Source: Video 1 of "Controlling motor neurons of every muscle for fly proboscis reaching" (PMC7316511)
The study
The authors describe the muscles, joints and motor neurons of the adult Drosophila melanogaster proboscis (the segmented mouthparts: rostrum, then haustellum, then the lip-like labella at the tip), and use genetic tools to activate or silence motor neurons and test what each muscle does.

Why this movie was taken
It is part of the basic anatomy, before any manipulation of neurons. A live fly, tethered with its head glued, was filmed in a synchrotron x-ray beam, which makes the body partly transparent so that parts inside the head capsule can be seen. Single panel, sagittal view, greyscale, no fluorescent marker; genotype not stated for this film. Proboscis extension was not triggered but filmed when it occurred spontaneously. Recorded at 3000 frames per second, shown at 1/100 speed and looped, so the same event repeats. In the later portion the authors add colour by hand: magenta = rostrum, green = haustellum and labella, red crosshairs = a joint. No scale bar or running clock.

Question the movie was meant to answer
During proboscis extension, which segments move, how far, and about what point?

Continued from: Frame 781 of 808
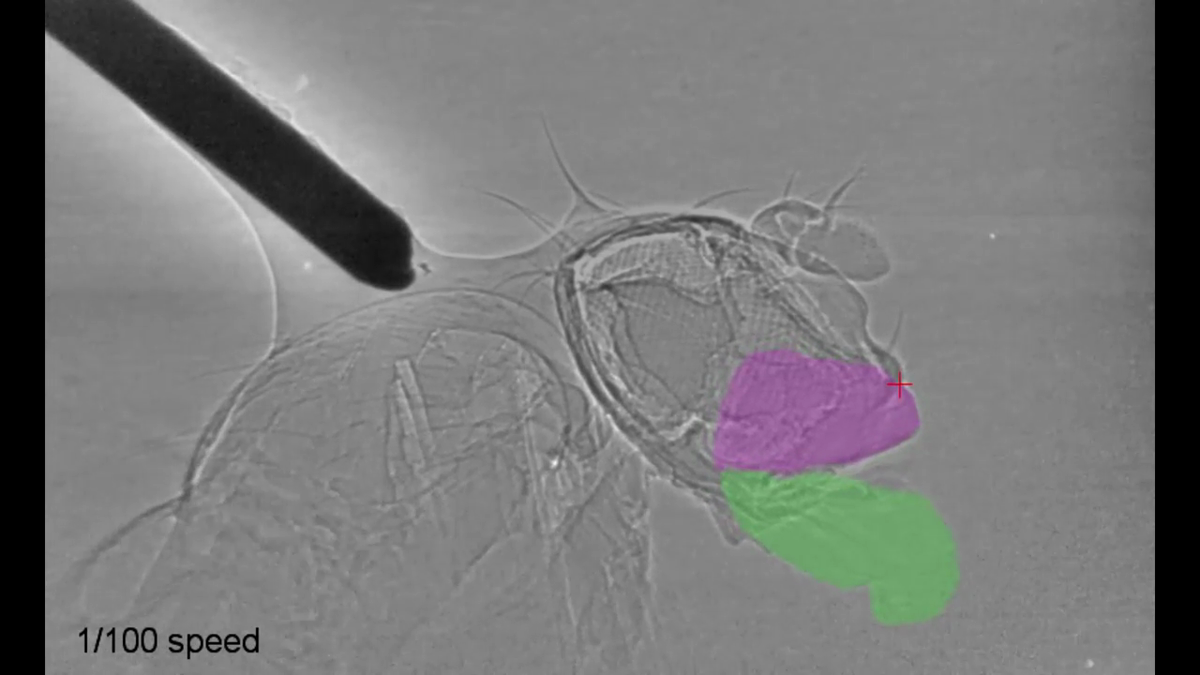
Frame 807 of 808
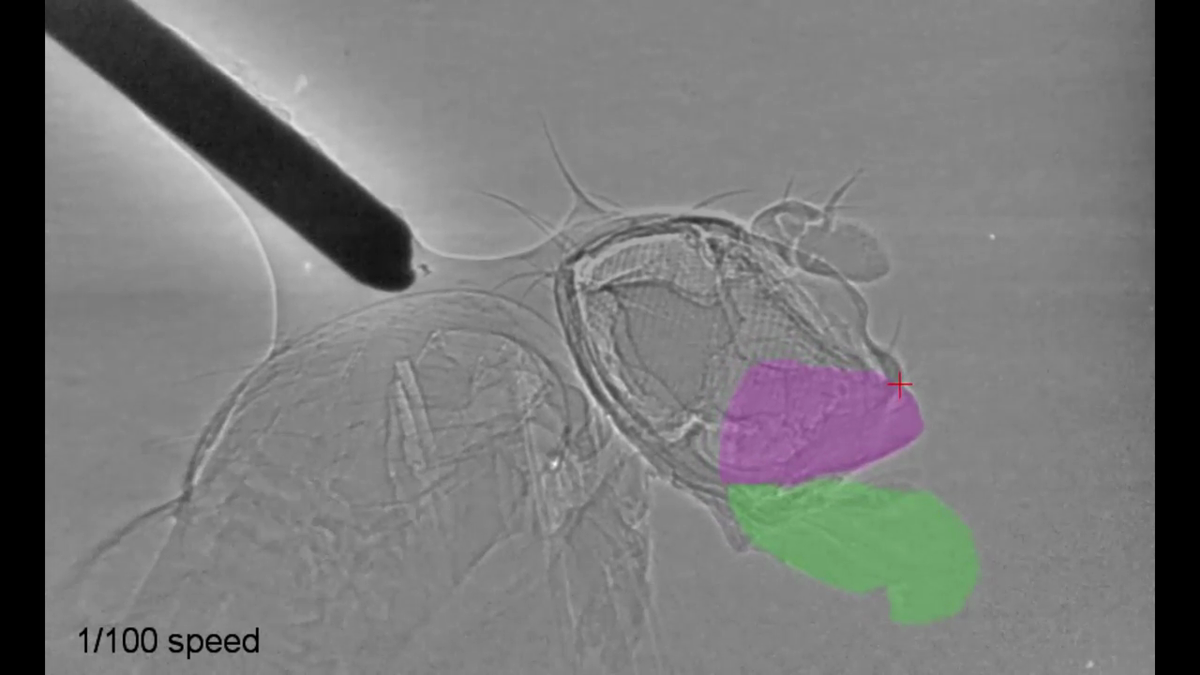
The fly is still extending as the film ends, in the last replay of the same event. Its rostrum turns another three to four degrees on the head in about 9 ms if frames correspond. The rostrum's buried rear end sinks and edges forward around the fixed front joint, through most of the interval, while eye and antenna hold still; protractors probably supply the torque.

The haustellum's base drops with the rostrum, and the labella advance steadily with little descent. They go slightly farther forward than a rigid turn predicts, along the haustellum, while its joint with the rostrum stays closed within measurement error. The extra outward shift is thus slowing as the rostrum's swing reaches its fastest.

The film therefore answers its question for early extension: the rostrum rotates about ten degrees on the front of the face, carrying a still-folded haustellum whose tip also shifts outward. It cannot show full unfolding, labellar spreading or which motor neurons fired.

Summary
The fly's proboscis works as a folded lever. The rostrum is stowed largely inside the head, and the haustellum and labella fold forward beneath it. From other work, protractor and extensor muscles, driven by few motor neurons, unfold the limb, and in sucrose-evoked extension the rostrum lifts before the haustellum extends (PMC5315463). Here the protractors probably turn the rostrum about its front hinge, so its buried rear sinks and the labella are carried forward.

The movie shows the beginning of one extension, replayed eight times: four plain passes, then from frame 405 four with the authors' tracing. Each pass lasts about 101 frames, or 34 ms if displayed and recorded frames correspond. The rostrum starts slowly, turning about two degrees in the first 12 ms, then swings through most of its ten degrees at about 400 degrees per second. The labella shift outward from the first milliseconds, ahead of most of that turn. The film cuts while the limb is still extending. No retraction is shown, since the apparent returns are loop cuts.

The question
The movie answers this partly. The rostrum rotates about ten degrees around a hinge at the lower front of the face; comparing frames 405 and 807 shows its rear sinking while the marked joint and head stay fixed. The untraced passes give the same angle, and a centre of rotation within roughly a tenth of the rostrum's length from the marked joint. This part is clear, though every pass is the same event.

The haustellum and labella are carried forward, still folded. The haustellum turns with the rostrum to within a degree or two, so no opening of their joint is resolved. The labella still finish farther forward and lower than rigid carriage predicts, by about an eighth of the rostrum's length along the haustellum. Their full range, the pivot of that joint, labellar spreading and the muscles responsible are not shown.

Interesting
1. The fly is probably flying while it extends. Texture over the lower thorax recurs about every 13 frames, near 230 per second, close to the roughly 200 per second reported in tethered flies (PMC4339832). In other work, proboscis movements in flight have been linked to tracheal ventilation, which could explain a spontaneous extension. Flight is fairly likely; the ventilation role is a guess. Record wingbeat, CO2 release and proboscis together, with and without proboscis motor-neuron silencing.

2. The mouthpart tip leads the rostrum. About half of the labella's extra travel is done by 13 ms, when the rostrum has turned only a fifth of its ten degrees. Easing retractors or early labellar drive could do this. Confidence is moderate for the timing, which shows without the tracing, and low for the cause, because this is one event. Track many extensions automatically while imaging calcium in identified muscles.

3. The labella travel beyond rigid carriage along the haustellum's length, with no joint opening. The haustellum may shift on soft membrane, or the labella may unfold or fill with hemolymph. The shift itself is fairly secure; its mechanism is a guess. Track internal landmarks or implanted x-ray-dense particles, and repeat with hemolymph pressure reduced.

